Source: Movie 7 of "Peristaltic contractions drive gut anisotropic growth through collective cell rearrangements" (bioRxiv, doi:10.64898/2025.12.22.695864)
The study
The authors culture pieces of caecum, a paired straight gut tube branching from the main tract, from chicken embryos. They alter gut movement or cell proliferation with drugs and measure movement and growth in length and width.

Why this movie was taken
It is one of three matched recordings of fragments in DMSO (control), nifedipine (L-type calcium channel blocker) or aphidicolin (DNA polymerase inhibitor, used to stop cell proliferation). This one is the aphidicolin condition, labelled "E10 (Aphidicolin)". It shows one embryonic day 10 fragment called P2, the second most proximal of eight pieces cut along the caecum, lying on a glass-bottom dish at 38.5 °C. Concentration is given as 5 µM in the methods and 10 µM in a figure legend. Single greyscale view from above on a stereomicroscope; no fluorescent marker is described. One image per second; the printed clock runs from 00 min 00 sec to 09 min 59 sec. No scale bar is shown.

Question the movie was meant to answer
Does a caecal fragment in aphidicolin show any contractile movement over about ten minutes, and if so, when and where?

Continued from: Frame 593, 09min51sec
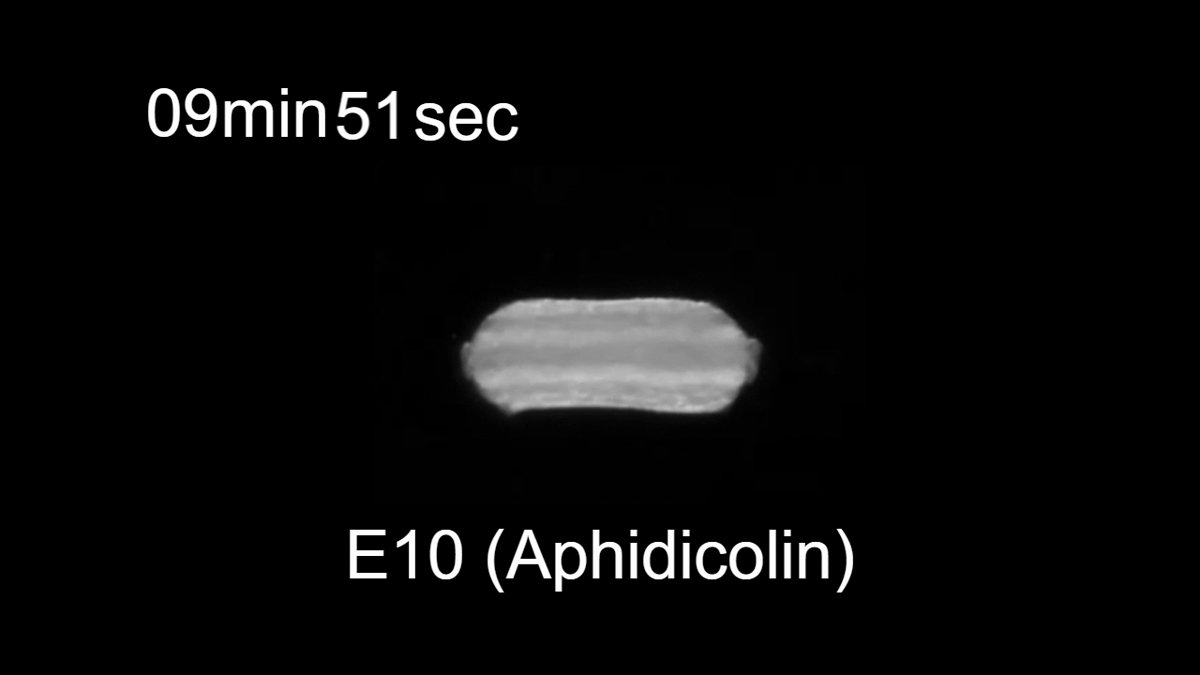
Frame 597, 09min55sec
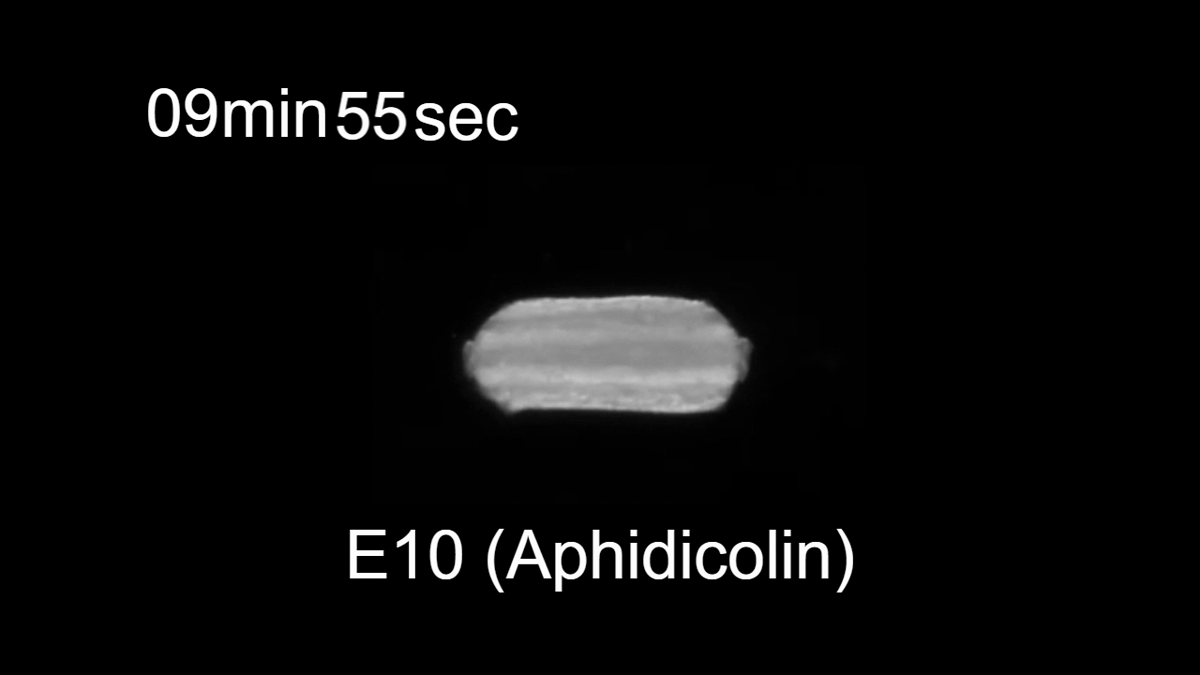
The fifth constriction completes its run to the tagged end, and the circular muscle relaxes behind it. By 593 seconds the middle has lost about a third of its waist and the untagged lobe has begun to retreat, while the tagged half is at its narrowest, about 5% below rest and about 8% at the shoulder. By 595 seconds that half is regaining width, and the fragment has shortened by about 4% since 591 seconds, most of it in the last two seconds and mainly at the untagged end.

The ring thus again crosses in roughly 4 to 6 seconds. Shortening probably starts slowly because tension at the tagged end holds the wall extended until calcium and myosin activity fall there too; recoil then speeds up. After about 240 seconds of rest, conduction is no slower than after 70, so coupling between muscle cells seems intact even though firing is sparse. Aphidicolin therefore leaves propagating contractions in place; normal rate and strength need the DMSO control.

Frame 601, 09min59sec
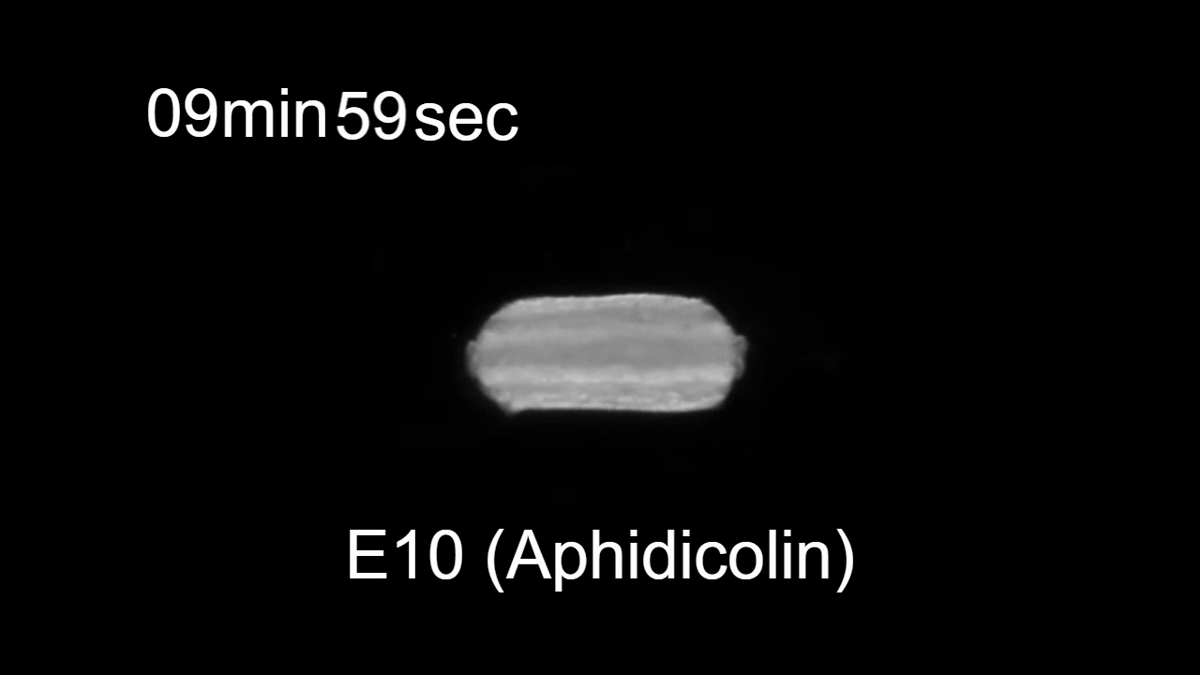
The circular muscle is relaxing after its fifth contraction, and the wall is still recoiling when the recording stops. Between 595 and 599 seconds the fragment shortens by another 2 to 3% as both lobes draw in, the untagged one slightly further, and its flanks widen by about 1%. More of the shortening comes before 597 seconds, so it is already slowing, as expected when falling muscle tension gives way to viscoelastic recoil. No new constriction starts, and the slow tail seen after earlier contractions is cut off.

Over ten minutes, this fragment in aphidicolin made five strong contractions, starting near 19, 125, 278, 347 and 587 seconds. Four ran from the untagged end and one from the tagged end. Muscle excitability, coupling and relaxation therefore persist with the drug present. The matched DMSO fragment also contracts five times in ten minutes at irregular intervals, so this pair gives no sign that aphidicolin slows firing, although single pieces cannot exclude a modest effect. Nothing here shows that cell division was actually blocked.

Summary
The embryonic caecum is a tube whose circular muscle can fire spontaneously. In chick gut of similar age, other work shows that waves are insensitive to tetrodotoxin, need calcium [PMC5319669] and depend on gap junctions between muscle cells [PMC11458798], producing a travelling ring of constriction largely without neurons. Here, in aphidicolin, the muscle contracted strongly five times, starting near 19, 125, 278, 347 and 587 seconds. Each ring crossed the fragment in roughly 4 to 6 seconds and reached the far end. Four rings began at the untagged end; the third began at the tagged end. As each ring narrowed the wall by about 7 to 8%, nearly incompressible tissue was pushed lengthwise and the fragment grew 11 to 12% longer. The untagged end always moved about twice as far as the tagged one, whichever way the ring ran, so the tagged end is probably held by the dish or stiffer. The fragment then lost half of the added length within about 6 seconds and crept back over tens of seconds, probably as muscle tension fell and the stretched wall recoiled. Between contractions the wall returned to within about 1% of its starting length, ending about half a percent shorter and slightly wider, so these were reversible movements with at most slight rounding, not measurable growth.

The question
Yes: this fragment contracts in aphidicolin, in brief, irregular events separated by about 105, 153, 70 and 240 seconds of onset-to-onset time. Rings start at either end, usually the untagged one, and travel along the piece. The movie answers this clearly for strong contractions; very weak or brief twitches could be missed. The best evidence is at 21–25, 127–131, 279–285, 349–353 and 589–593 seconds; among the frames above, 4:41 shows the narrowed waist and lengthening against rest at 2:05 and 7:13. The matched DMSO fragment behaves similarly: five contractions, gaps of about 166, 86, 114 and 60 seconds, and lengthening of 10 to 12%. The nifedipine fragment shows no contraction. Sparse, irregular firing is therefore not peculiar to aphidicolin, and the movement depends on L-type channels. The movie only partly answers where along the caecum contractions begin, because the proximal end is unmarked. One fragment per condition cannot exclude a modest drug effect on rate, strength or speed, and nothing here shows that proliferation was blocked.

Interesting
1. The ring can travel in both directions. Muscle at either end probably reaches threshold, and coupling has no strict polarity. The reversal is clear though single here, and the DMSO fragment also shows both directions, three events one way and two the other. Cutting may unmask these origins: isolated caecum pieces, including P2, reveal a rhythm of their own that neighbours suppress in the intact organ [PMC11903454]. Calcium imaging in intact and recut caeca, with proximal ends marked, would test this.

2. Intervals vary more than threefold while lengthening stays similar, here and in DMSO. This suggests a nearly all-or-none wave triggered irregularly. I am moderately sure; five events each are few. Rings also take about 7 to 8 seconds to pass between matching positions near the two ends in DMSO, against 3 to 4 seconds here, which could be fragment variation. Hour-long recordings of many fragments, with tetrodotoxin to silence neurons, would separate random firing, gradual slowing, neuronal input and a true change in conduction.

3. Each constriction stretches the wall lengthwise, and recovery takes tens of seconds. Circular muscle could therefore repeatedly load the mesenchyme along the axis and perhaps favour elongation; sustained tension applied for two days does lengthen embryonic gut in culture [PMC5902462]. The stretch is clear; a role in growth is a guess. Imposing matching stretch on nifedipine-treated fragments and measuring growth in length and width would test it.

